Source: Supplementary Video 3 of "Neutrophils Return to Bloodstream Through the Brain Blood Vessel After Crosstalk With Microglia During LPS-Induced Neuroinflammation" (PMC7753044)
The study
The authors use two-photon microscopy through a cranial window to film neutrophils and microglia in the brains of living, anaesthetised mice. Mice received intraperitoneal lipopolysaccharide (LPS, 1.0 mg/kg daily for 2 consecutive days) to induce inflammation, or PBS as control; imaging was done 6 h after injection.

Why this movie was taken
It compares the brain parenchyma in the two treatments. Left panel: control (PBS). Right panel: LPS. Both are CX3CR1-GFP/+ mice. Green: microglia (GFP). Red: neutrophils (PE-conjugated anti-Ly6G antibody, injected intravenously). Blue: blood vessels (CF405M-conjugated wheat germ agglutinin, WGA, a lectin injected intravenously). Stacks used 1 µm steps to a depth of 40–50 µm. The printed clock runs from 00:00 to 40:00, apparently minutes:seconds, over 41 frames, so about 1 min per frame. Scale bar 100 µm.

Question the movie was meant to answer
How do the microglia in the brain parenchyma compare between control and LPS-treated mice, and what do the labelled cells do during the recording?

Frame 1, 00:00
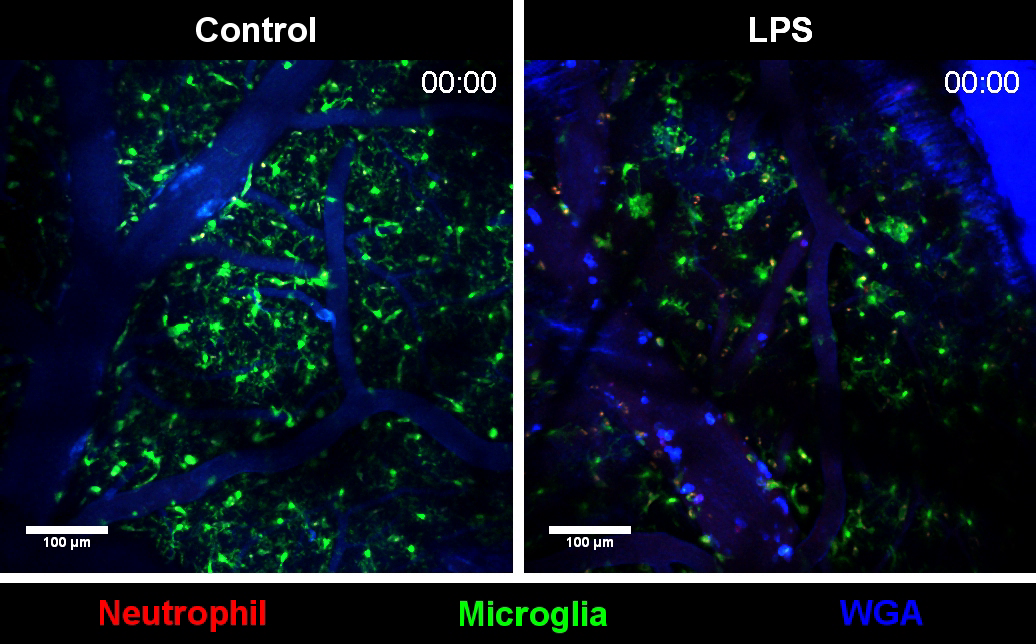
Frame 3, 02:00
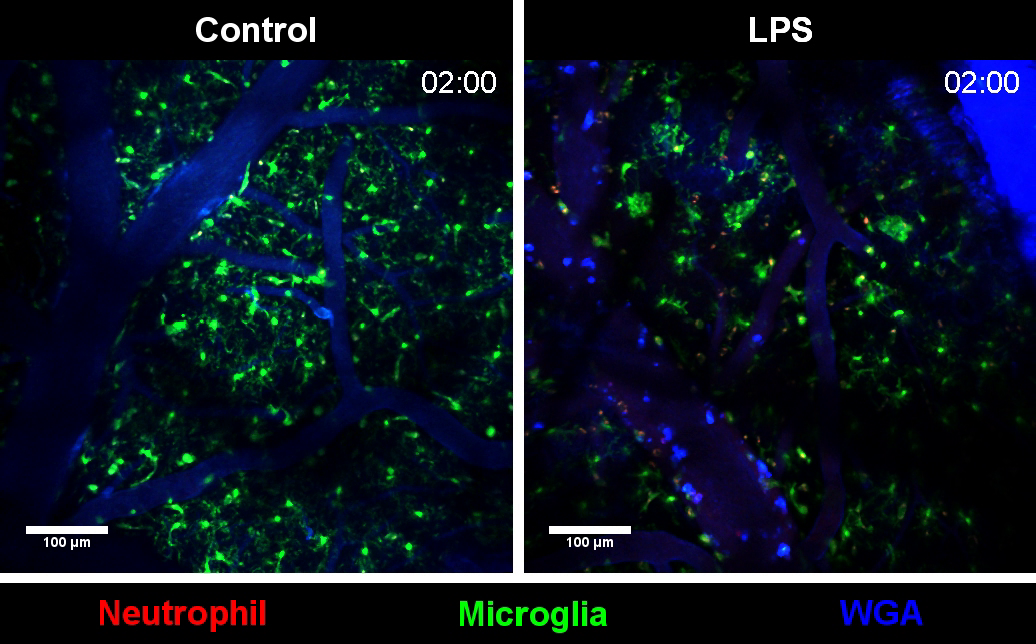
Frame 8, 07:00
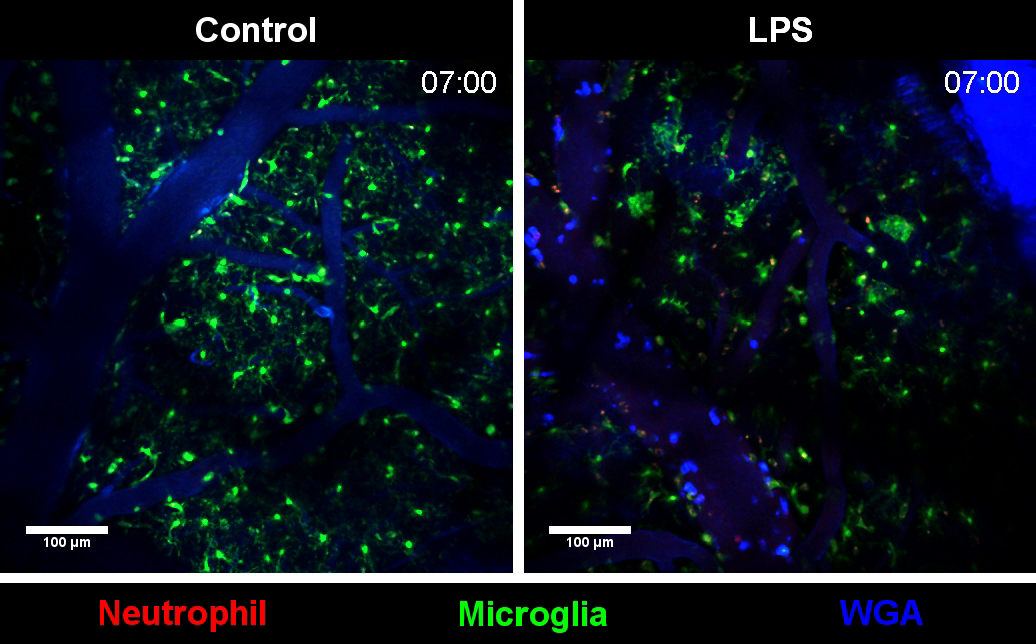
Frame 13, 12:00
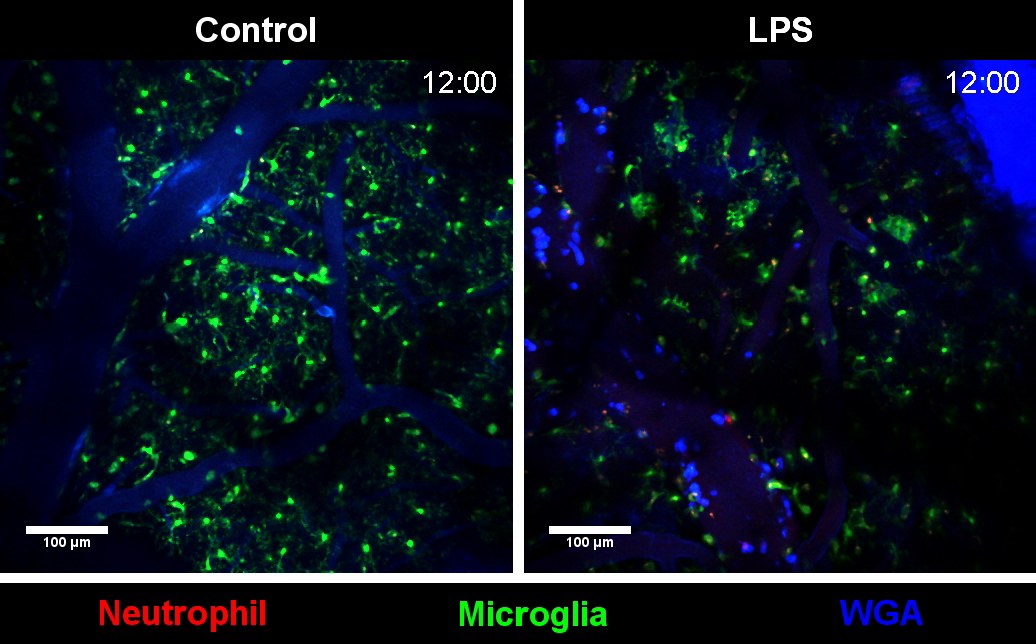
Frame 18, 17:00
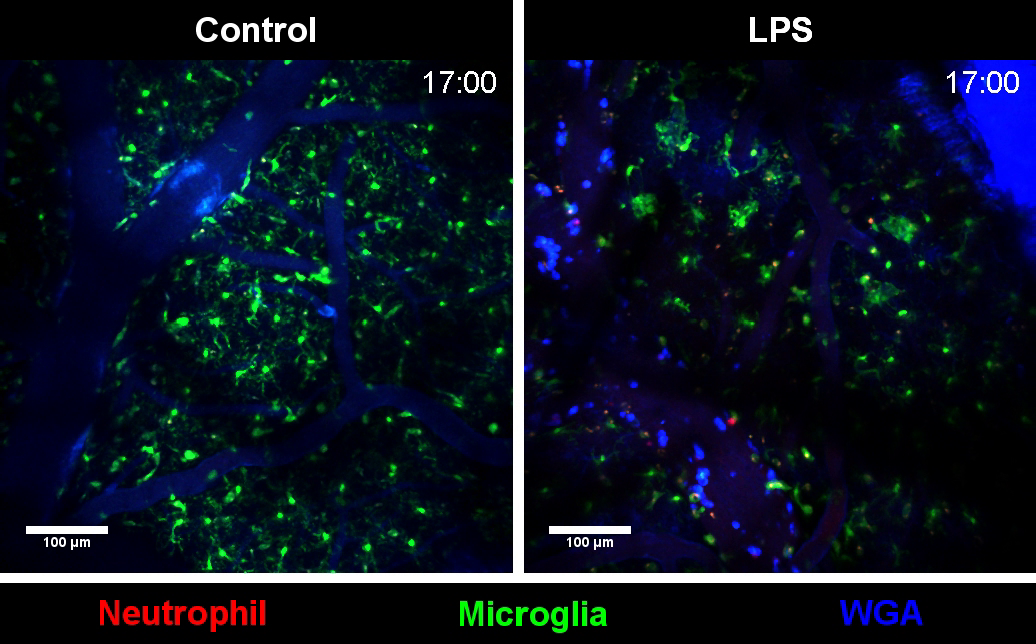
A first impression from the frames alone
A granular reactive clump turns into a rimmed oval with a paler centre and then re-extends. Frames: the tapered clump loses its tip from 03:00, becomes lobed with ring-like loops by 12:00-17:00, fills into a smooth oval with a rim from about 20:00, and its tip reaches a bushy neighbour by 40:00. Other clumps keep their outline, so a field-wide focus change is insufficient. Knowledge: microglia at an injured brain surface can form honeycomb or amoeboid shapes and engulf material. Inference: this could be a phagocytic or wrapping event, several cells rearranging, or a border macrophage.

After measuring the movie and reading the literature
An inflamed brain immune cell shrinks, then spreads
In a mouse given a bacterial toxin, one very large fluorescent immune cell (or tight cluster) in the filmed brain tissue pulled in its tip, became lobed, then spread into a bright-edged shape with a paler middle and reached toward a neighbour, all within 40 minutes.

Two limits come first. Only flattened projections exist, so thickness and cell number cannot be tested; and this is one clump in one mouse. Of five large clumps in the LPS panel measured the same way, one shows the full sequence.

In that clump the shape change is real. At about 03:00 a bud separates from its tapered tip, and the tip withdraws some 13 µm. Corrected for dimming, its projected area falls from about 1120 to 830-860 µm2 and ends near 1220-1240 µm2, although the last value may include part of a bridge to its neighbour. It is lobed and looped at 12-16:00, smoother from 20-24:00, and clearly rimmed only after about 31:00. The dark gap to the bushy neighbour closes between about 20:00 and 40:00.

Focus and drift do not explain all of it. The field slides about 7 µm sideways, which I corrected. A nearby soma and small granules fade, so some movement in depth is possible. But the left and right clumps keep both pattern and area. The first reader's wider statement fails: the upper clump changes pattern as much as the target, and loops or holes appear in three of five clumps.

The meaning stays open. The pale middle holds no labelled neutrophil and keeps some green. That favours a thin spread sheet, and in Video 6, another recording of the same clump, the pale lobe breaks up while green material bridges to the neighbour. I put a single contracting and re-spreading cell at about 55%. However, the enclosed dark core is about 35 µm2, a size that could hold a cell, so wrapping of something unlabelled remains possible. I had earlier argued that the lobe was too large; that was wrong. Several cells rearranging, or a border macrophage, also remain possible.

The paper uses this clump twice without saying so in the text I read. Its first frame is Figure 2C, the example of an activated microglial cell. Its extension is Figure 3C-D, read as attraction to a neutrophil-microglia contact. The sequence is visible in Video 4 but not described. Because the clump was already changing shape in this recording, extension in the other may not need a new contact; this is inference, and the order of the recordings is only probable.

Flat net-like microglial protrusions near infiltrated neutrophils are known from stroke, and activated microglia are known to change surface quickly. What is left is one timed example of a known kind, useful mainly as a caution in reading two figures.

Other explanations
(a) Cup or wrapping round an unlabelled object, about 17%. For: rim; enclosed dark core of 32-40 µm2, about 7 µm across if round, which is cell-sized. My earlier argument that the lobe is too large for a neutrophil used its outer size and is withdrawn. Against: no red or bright blue object inside; GFP remains in it, though light from above and below could do that; it does not visibly close.
(b) Several cells rearranging, about 15%. For: about 1100 µm2, several bright bodies early. Against: one dense body later.
(c) Axial drift through an unchanging cell as the whole cause, about 8%. For: nearby soma and granules fade. Against: left and right clumps keep area and pattern, loops form and vanish in minutes, and the area returns.
(d) Border-associated macrophage, about 5%: CX3CR1-GFP cannot distinguish it.

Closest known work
Nearest: PMC5854356 (opened, passages): states that microglia form 'flat net-like membrane protrusions' toward infiltrated neutrophils in vivo, citing an earlier paper I did not open, and shows neutrophil uptake. Same: flat net-like GFP shapes with neutrophils in the tissue. Differs: stroke. Left as new: only the timed shrink-then-spread sequence in one clump in an LPS brain.
PMC7753044 (source, opened): same clump, extension reported.
PMC7250868 (opened, passages): activated spinal microglia change surface by about ±15% in 30 min and form cups, one over about 4 min. Differs: ex vivo, nerve injury.
PMC8525634 (opened, passages): sealing processes within minutes and amoeboid cells at 30 h under an injured brain surface. Differs: trauma.
PMC10217139 (opened, passages): hypertrophic amoeboid-like microglia 4 days after LPS. Differs: days, not minutes.

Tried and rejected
Fixed-threshold area: exaggerated the shrinkage and understated the regain; replaced by brightness-scaled areas. Whole-clump centre/rim ratio: shows no dip, as the bright body lies inside; line profiles and a hole test used instead. The argument from lobe size against engulfment: withdrawn. Control size census: unusable. Dating Video 6: clump matches its first frame best at 35-40 min (0.83 against 0.60 at 00:00), but the neighbour matches best at 20 min (0.59), so 'later' is probable only. Red or bright blue cargo: none. Ten literature searches found no paper with this exact sequence; this is a bounded search, and the honeycomb/jellyfish injury work is a memory lead, not opened.

